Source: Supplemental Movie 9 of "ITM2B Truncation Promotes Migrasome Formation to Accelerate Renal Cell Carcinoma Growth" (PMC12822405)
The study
The authors ask what a cleaved N-terminal fragment of ITM2B does in kidney cancer cells. Migrasomes are vesicular organelles that grow at the ends or intersections of retraction fibers, thin membrane tethers left behind by migrating cells. TSPAN4 is a tetraspanin protein used as a migrasome marker.

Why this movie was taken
To follow the fragment and TSPAN4 together in living cells. Human 786-O renal carcinoma cells express GFP-ITM2B 1-115 (the N-terminal fragment; GFP, shown green) and TSPAN4-mCherry (presumably the red channel; overlap looks yellow to orange). It is a single-panel, two-color time-lapse. For live migrasome imaging, the methods describe fibronectin-coated dishes and an Olympus SpinSR confocal system. The printed clock runs from 00:00 to 05:23, but its units are not stated (h:min or min:s). No scale bar is visible in the two frames seen, and the frame interval is not given.

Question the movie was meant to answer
Where and when do the ITM2B fragment and TSPAN4 appear relative to each other at sites where migrasomes may form?

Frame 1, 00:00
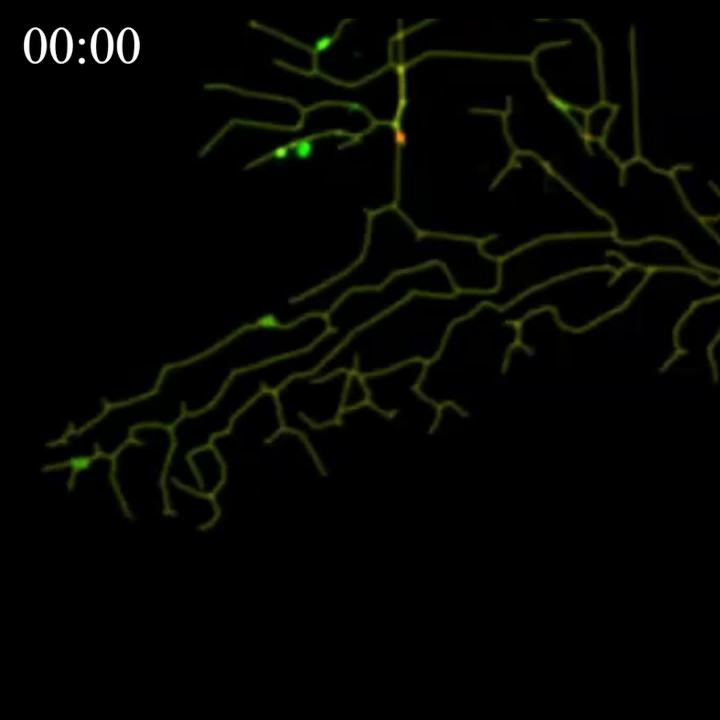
These are retraction fibers of 786-O kidney cancer cells: thin membrane tethers, anchored to the substrate, that a cell pulls out as its rear withdraws. No cell body is in view, so the direction of migration is unclear. In other migrating cells, migrasomes begin as swellings of such fibers that hold little TSPAN4; the tetraspanin then moves in and stabilizes them (PMC9950420). ITM2B is a single-pass membrane protein whose 1-115 fragment probably retains the transmembrane segment, so it could travel in the same membrane. The experiment asks whether fragment and TSPAN4 gather at the same sites, and which arrives first.

At the start, the branched network is already laid down, and most fibers carry both proteins at a low, even level. The stretch of the main fiber above the TSPAN4-rich spot is about twice as bright in both, probably because two strands run together there. Concentration elsewhere is local and unequal: the GFP-tagged fragment dominates in several patches, including a round body against one fiber, with a smaller neighbor that seems to hold some TSPAN4 as well. One spot on the long unbranched stretch just below a junction is instead TSPAN4-rich. Most junctions and tips are bare. The fragment-rich spots may be early migrasomes, but they could also be fragment clusters or vesicles; one frame cannot show which protein came first.

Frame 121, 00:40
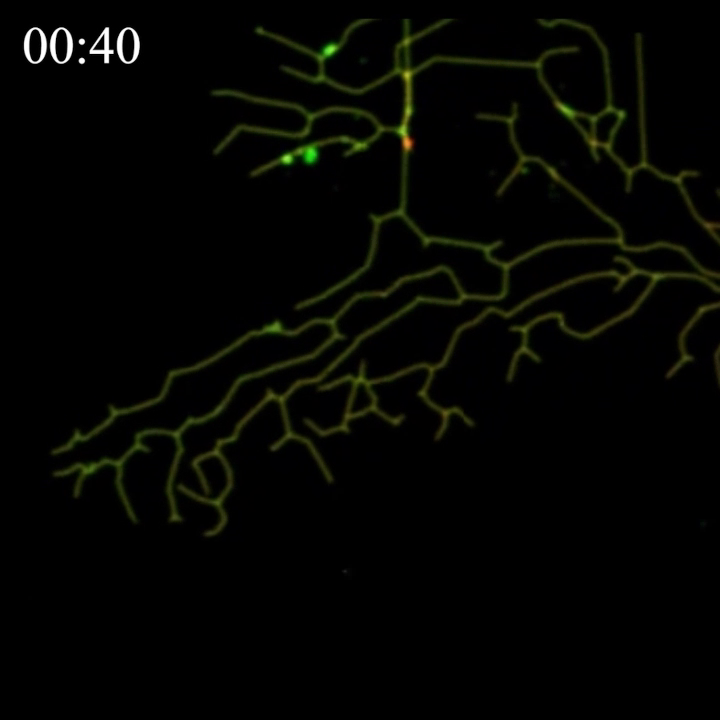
The retraction fibers hold their branching pattern, as expected of tethers pinned to the substrate; the whole network shifts together, which is drift rather than migration. What changes is the fragment's distribution along them. Two fragment-rich swellings shrink and fade progressively: the one near the far end of the lower fibers, now little more than a faint thickening, and more mildly the one on the long fiber above it. The fragment there probably spreads back into the fiber membrane, or the swelling flattens; local bleaching is less likely, because the round bodies beside the upper fiber stay bright. Those bodies therefore look like more stable compartments.

Weak fragment signal also appears at a corner of the small fiber loop and beside a nearby branch point, perhaps new accumulation. The TSPAN4-rich spot persists without gaining obvious fragment, and the fading swellings never gained clear TSPAN4. So far, fragment accumulation alone does not ensure a lasting swelling, and neither protein has visibly recruited the other.

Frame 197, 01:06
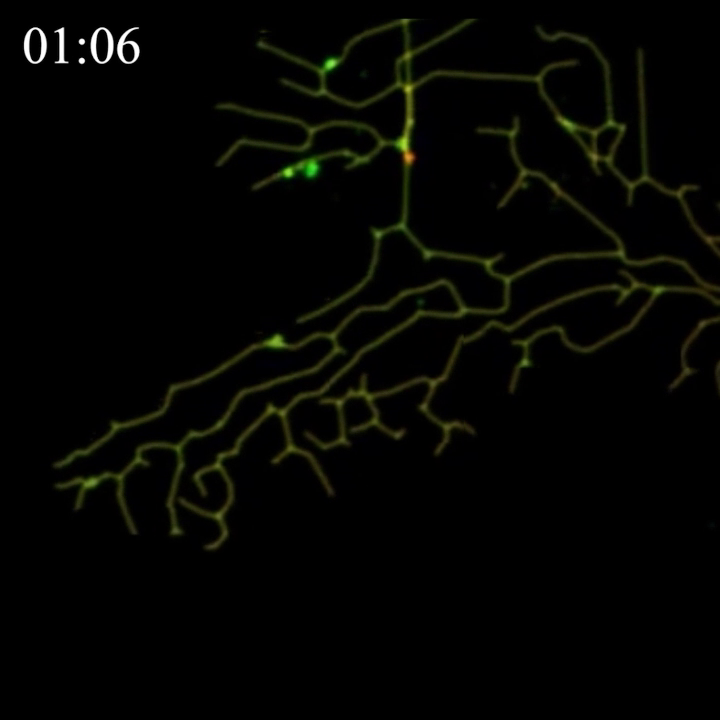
The retraction fibers concentrate the fragment again at a few discrete sites. The junction beside the TSPAN4-rich spot gains fragment progressively and swells, while the swelling on the long fiber and the one near the lower fibers' far end both recover. Their earlier fading was therefore reversible, not a steady loss. Fragment also appears late at a small side-branch fork, while the accumulation at the fiber loop's corner weakens, so these sites probably exchange membrane protein with the fibers.

TSPAN4 now joins the two recovering swellings. Both were fragment-rich and TSPAN4-poor before; by 01:06 their TSPAN4 has climbed by roughly a third relative to the fibers as their fragment returns. That order, swelling first and tetraspanin second, fits the two-stage pathway described for other cells (PMC9950420). The growing junction also carries both proteins, yet the adjacent spot stays TSPAN4-dominated. It could be an early migrasome forming beside a preexisting TSPAN4 domain, but proximity does not show recruitment.

Among the lower side branches, a pointed junction opens between about 00:43 and 01:06 into two separate attachment points. Membrane tension or local unzipping probably moved it, so the pinned network is not entirely static.

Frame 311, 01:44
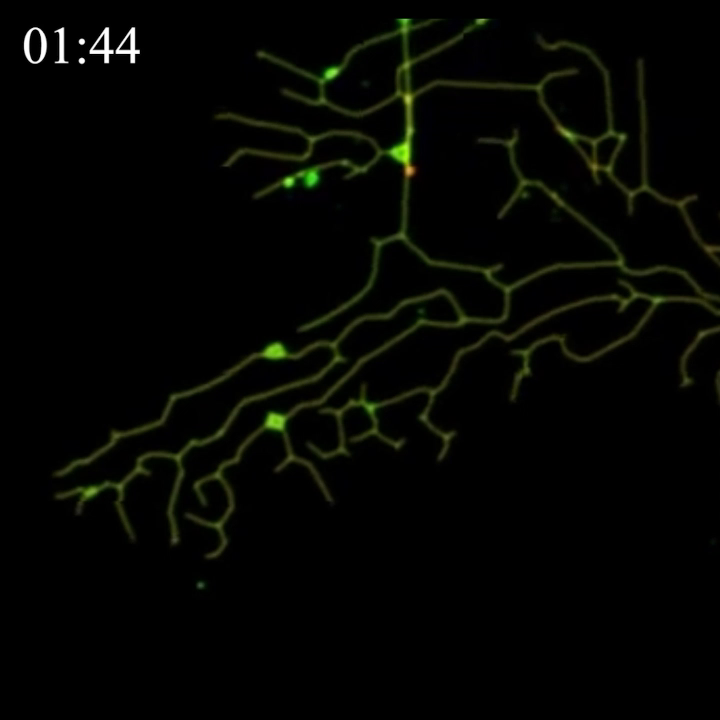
Several junctions of the retraction fibers are now inflating into angular, fragment-rich compartments. The clearest is a lower junction next to the one that just split in two. Fragment appears there as a small spot, becomes a triangle by about 01:13, fills the space between three fibers by about 01:25, then holds as a four-cornered body. The junction beside the TSPAN4-rich spot and the swelling on the long fiber also enlarge. At the upper junction the rim begins to outshine the center, most clearly in TSPAN4, which suggests membrane around a lumen, as in a migrasome, with attached fibers pulling out the corners; flat membrane webs remain possible.

Not every site matures. One attachment of the split junction fills as a similar triangle but shrinks again by 01:44, fragment gathers at the left corner below the unbranched stretch and then disperses, and the small side-branch fork fades.

At the lower junction no TSPAN4 focus comes first, but TSPAN4 is not absent: it rises within about a frame of the fragment, reaching about three times the fiber level against about four for the fragment. The transient sites gain some of both as well, so joint arrival alone does not ensure that a swelling lasts.

A faint fragment-labelled patch enters beside the upper fibers at 01:43, perhaps the edge of a cell.

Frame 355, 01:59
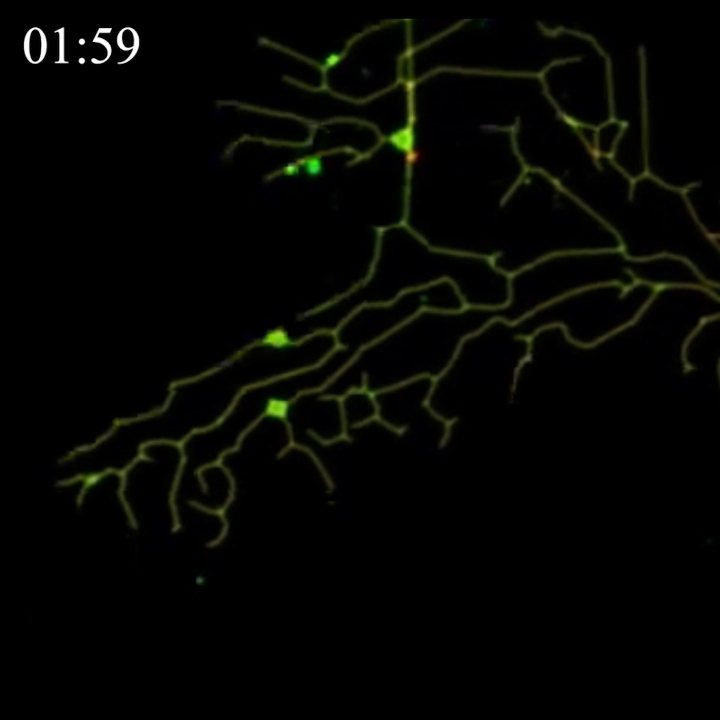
The retraction fibers keep their larger fragment-rich compartments while a smaller accumulation disperses. Growth is now unequal: the swelling on the long fiber and the four-cornered lower body enlarge only slightly, while the triangular junction keeps widening at a steady pace. Its rim outshines its center, more clearly in TSPAN4 than in the fragment, which still fills much of the body; that fits TSPAN4 held in a bounding membrane, though blur in a body this small makes the lumen uncertain. By contrast, the branch point beside the four-cornered body loses its fragment signal progressively, leaving a fork little brighter than its fibers. Its TSPAN4 falls as well, so both proteins probably diffuse back into the tethers, and perhaps only sites that store enough membrane, or stabilize its curvature, are retained.

The TSPAN4-rich spot remains next to the triangular junction without merging into it. The persistent swellings show no separate TSPAN4 focus, but each keeps TSPAN4 at well over twice the fiber level, enough that it could help hold them open. The tips look ragged only in the last, grainier frame, so this is not evidence that fibers are breaking.

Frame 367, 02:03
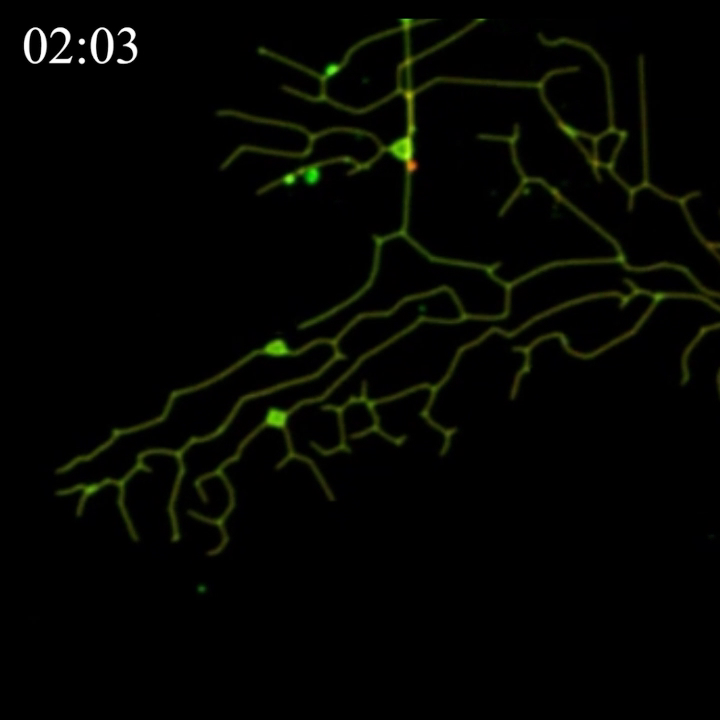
The retraction fibers and their swellings are essentially in a holding phase: over this short interval no compartment clearly forms, disperses or merges. The tips are again smooth and continuous, confirming that their ragged look was an image-quality effect and the tethers did not fragment. The slight shift toward the fragment's signal occurs all along the network at once, as sharpness returns, so it should not be read as new protein delivery.

The triangular junction shows a dimmer center within a rim that carries both proteins, and the contrast is stronger in TSPAN4. The four-cornered body is still evenly filled with fragment, yet its TSPAN4 also lies mostly around the margin. This strengthens the case for membrane enclosing a lumen that contains some fragment, although a thin web stretched between fibers could look similar.

The TSPAN4-rich spot still sits against the fiber just below the triangular junction, touching but distinct. Such stable separation suggests two neighboring membrane domains or compartments that do not readily mix, rather than steady merging of the spot into the growing body.

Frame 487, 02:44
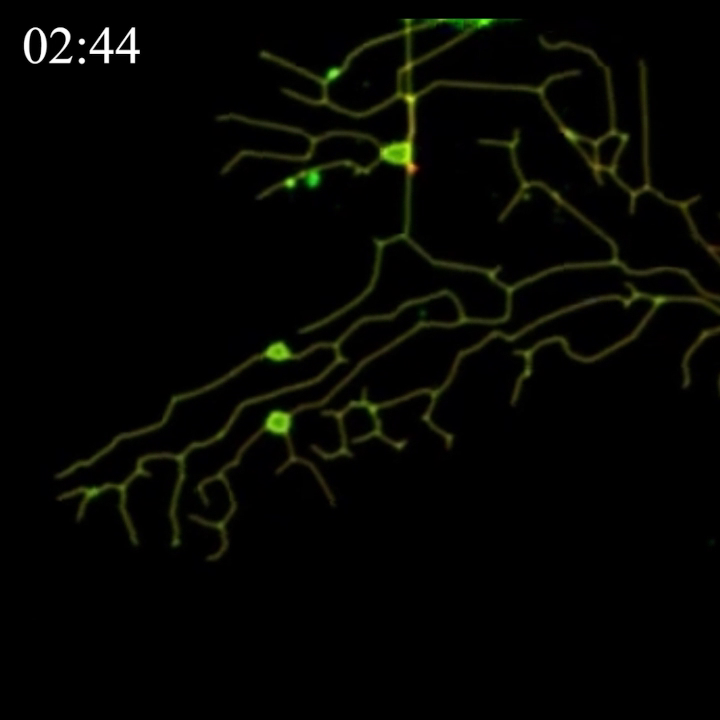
The retraction-fiber compartments leave their holding phase and all three large ones swell again. The triangular junction nearly keeps its shape until about 02:37, then widens away from the main fiber over roughly eight clock units, taking in the short stem that linked it to the forked side fibers. Membrane from that stem probably feeds the body. By 02:44 its area is about a third larger, with a rim of both proteins around a broader dim center.

The four-cornered body grows by about two fifths, gradually loses its sharp corners and shows a dim center, while the swelling on the long fiber enlarges modestly. Rounding suggests that internal pressure or membrane stiffness is beginning to outweigh fiber pull, which favors lumen-containing, migrasome-like bodies over flat webs, although a single plane cannot prove it.

The TSPAN4-rich spot stays at the enlarged junction's lower corner and looks no larger. The growing bodies keep their own TSPAN4 at a nearly constant enrichment, so TSPAN4 must be added as they expand.

Fragment-rich lobes and spikes come and go from about 02:16 where the upper fibers leave the field. Such changes from frame to frame suggest the active edge of a cell, although drift also brings slightly more of it into view.

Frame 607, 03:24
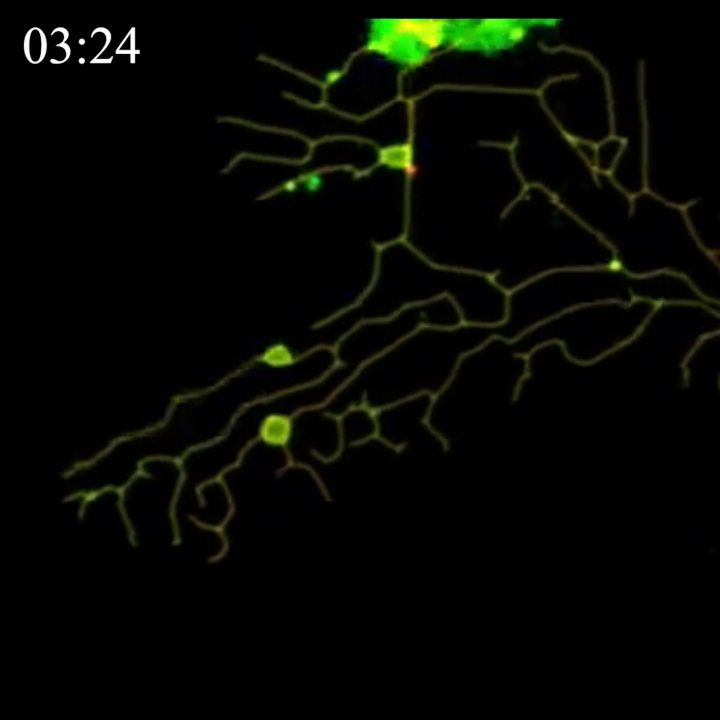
A cell is moving onto the retraction-fiber network. From about 02:52 its lobed margin, rich in the fragment and with a patch where both proteins overlap, advances over the upper fibers. It could be a neighbor crawling in or the parent cell turning back. In other systems cells can take up migrasomes they meet, but no swelling has been reached and engulfed here.

Most fibers stay in place, but the bright main fiber between the topmost junction and the triangular body loosens from about 02:55 into two strands. One keeps its path, while the other runs from the body toward the advancing cell and leans aside, most clearly at 03:04–03:06, before they lie together again by 03:14. The cell probably pulls on a tether that ends at this body.

Farther out, the four-cornered body enlarges by more than half and rounds, and the swelling on the long fiber fills out too. Both lie well away from the cell edge, so their membrane probably comes through the fibers rather than from contact.

A bare junction on the right-hand fibers gains a compact spot at 03:14, carrying both proteins at full brightness from one frame to the next. Such a sudden step looks like a preformed packet arriving along a fiber more than local growth. The TSPAN4-rich spot stays separate from the triangular body, which grows little.

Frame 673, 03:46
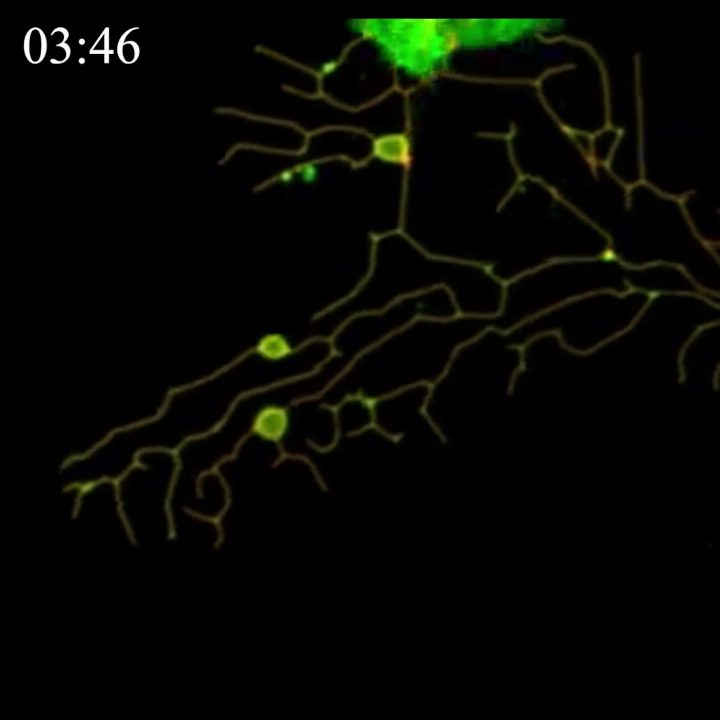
The cell keeps crawling over the upper fibers, extending and reshaping its leading margin as it goes. A narrow fragment-rich lobe reaches toward the topmost junction of the main fiber by about 03:31, then broadens and shifts sideways with little further net advance. This start-and-stall is typical of a protruding edge exploring its substrate, and the fibers may serve as an adhesive track. The patch carrying both proteins changes shape and fades, so it is probably a mobile membrane or vesicle pool. As the margin arrives, the main fiber below it loses about half its signal in both proteins and settles at the level of a single fiber. One of its two strands has probably been pulled away or taken back by the cell. The triangular body still lies ahead of the margin and is not engulfed.

All three large bodies keep growing, each by roughly 15 to 25 percent in area. The four-cornered body is now nearly round, and the one on the long fiber rounds into a rimmed bulge, further favoring closed, lumen-containing compartments. The recent junction spot also persists, with both proteins.

The TSPAN4-rich spot looks less distinct from the triangular body, whose swelling edge now crowds it; color flicker between frames leaves any mixing uncertain.

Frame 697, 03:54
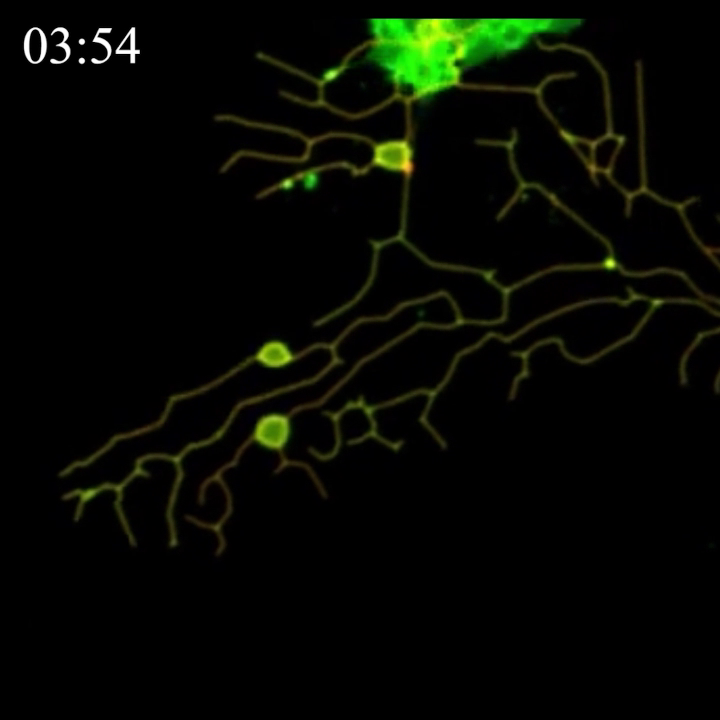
The cell at the top is probing the fiber network with short-lived protrusions rather than advancing steadily. A smooth lobe spreads past the topmost junction at about 03:49. It gives way to thin spikes, and a fragment-rich strand briefly runs along the upper left fiber to the spot at its fork. The spikes and strand are gone by about 03:53, and a broader margin then settles against the junction. Such quick turnover suggests actin-driven lamellipodia and filopodia, though actin is not labeled. The strand may have used the fiber as a track, but the spot at its end is not visibly taken up.

Patches carrying both proteins reappear inside the cell, consistent with a mobile membrane or vesicle pool.

The three large swellings are still growing slightly, by about 5 to 12 percent in area, and keep their dim centers; the small junction spot persists. Bodies far from the cell grow as much as the one beside it, so their growth does not visibly depend on this probing. The TSPAN4-rich spot is again distinct beside the triangular body, so the mixing suggested earlier was probably only color flicker.

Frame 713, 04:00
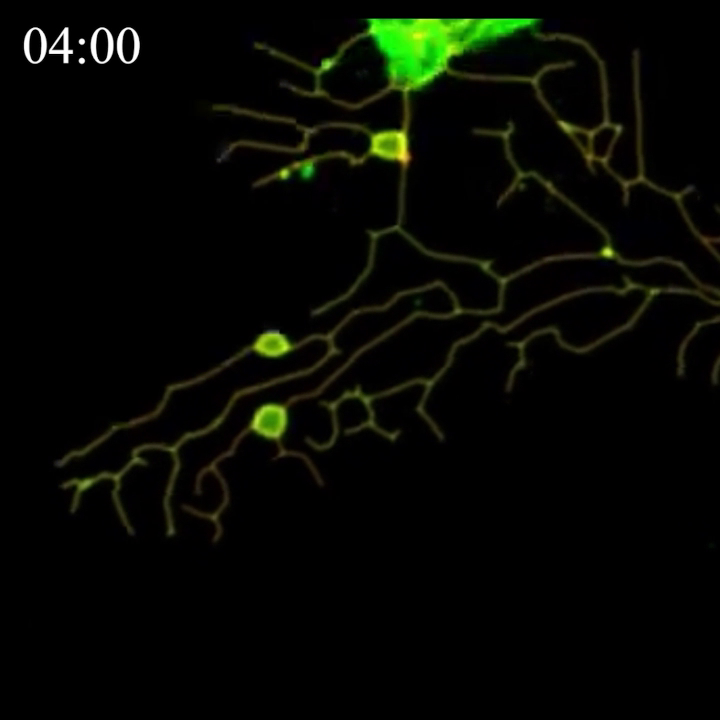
The cell continues to cycle between withdrawal and protrusion at the fiber network. Its broad margin draws back from the topmost junction and the fiber to its right by about 03:57. A blunt, fragment-rich lobe then returns to the junction by 03:58 and is still there at 04:00. The earlier note that the margin had settled was therefore premature. Local actin-driven extension alternating with contraction or weak adhesion would explain this, though neither is labeled.

The uncovered fibers reappear in place with their usual signal, so the cell probably slid over them without stripping off much membrane or dragging them from their anchors.

The three large fragment-rich bodies and the small junction spot keep their size and shape. The TSPAN4-rich spot remains distinct at the triangular body's lower corner, so brief contact with the nearby cell edge triggers no visible growth or mixing. The ragged tips at 04:00 come with poorer image quality and do not show breakage.

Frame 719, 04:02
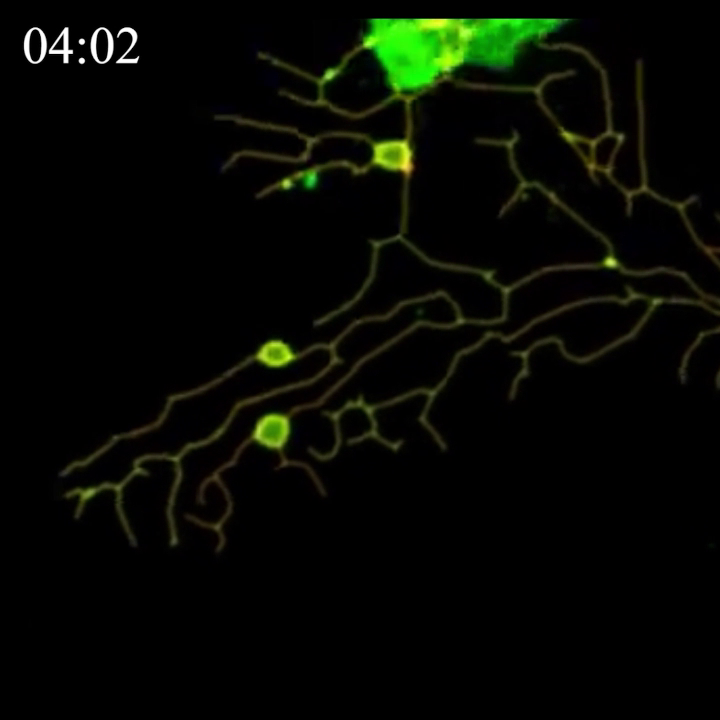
The cell at the network's edge shifts its protrusion sideways: the lobe at the topmost junction stalls while a second one spreads beside it. The first lobe becomes ragged and sends a faint fringe just past the junction by 04:01, then draws back slightly, leaving the junction exposed by 04:02. Meanwhile a dimmer, fragment-labelled sheet broadens step by step toward the right-hand fibers, by more than the shared drift of the network. Its weaker signal suggests a thin lamella, probably actin-driven. A patch carrying both proteins lies between the two lobes, perhaps a membrane or vesicle pool near the base of the new protrusion, though nothing shows that it supplies it.

Outside the cell, the three large bodies and the small junction spot keep their size, and the TSPAN4-rich spot stays distinct beside the triangular body. Rearrangement of the cell edge therefore still has no visible effect on these compartments.

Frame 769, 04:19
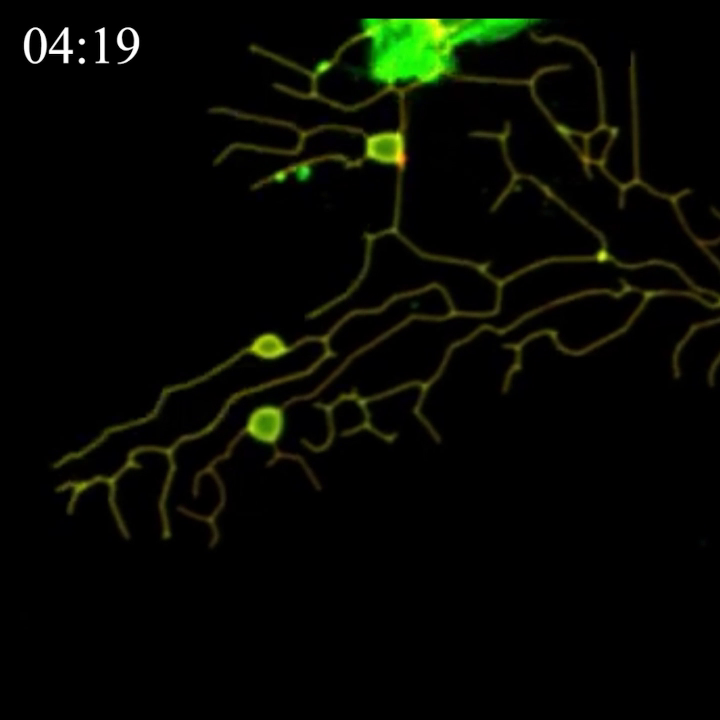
The cell at the network's edge sends out another round of short-lived protrusions, then withdraws. A fine strand appears beside the main fiber by about 04:05 and is clearest at 04:08, when it runs from the topmost junction toward the triangular body. It gives way to a faint fringe, and by 04:16 short fragment-labelled spikes project on both sides of the junction. By 04:19 the spikes are gone, the lobe has pulled back to expose the junction, and the thin sheet toward the right-hand fibers has narrowed to a streak. That sheet was therefore a transient lamella, not the start of sustained sideways migration. Growth and loss this quick would fit actin-based filopodia that fail to gain firm adhesion, or collapse as the edge contracts.

Even with the strand close by, the triangular body keeps its shape and rim, and its TSPAN4-rich spot stays distinct. The other two large bodies and the small junction spot also persist without clear growth, so they are probably stable without sustained contact with this cell edge.

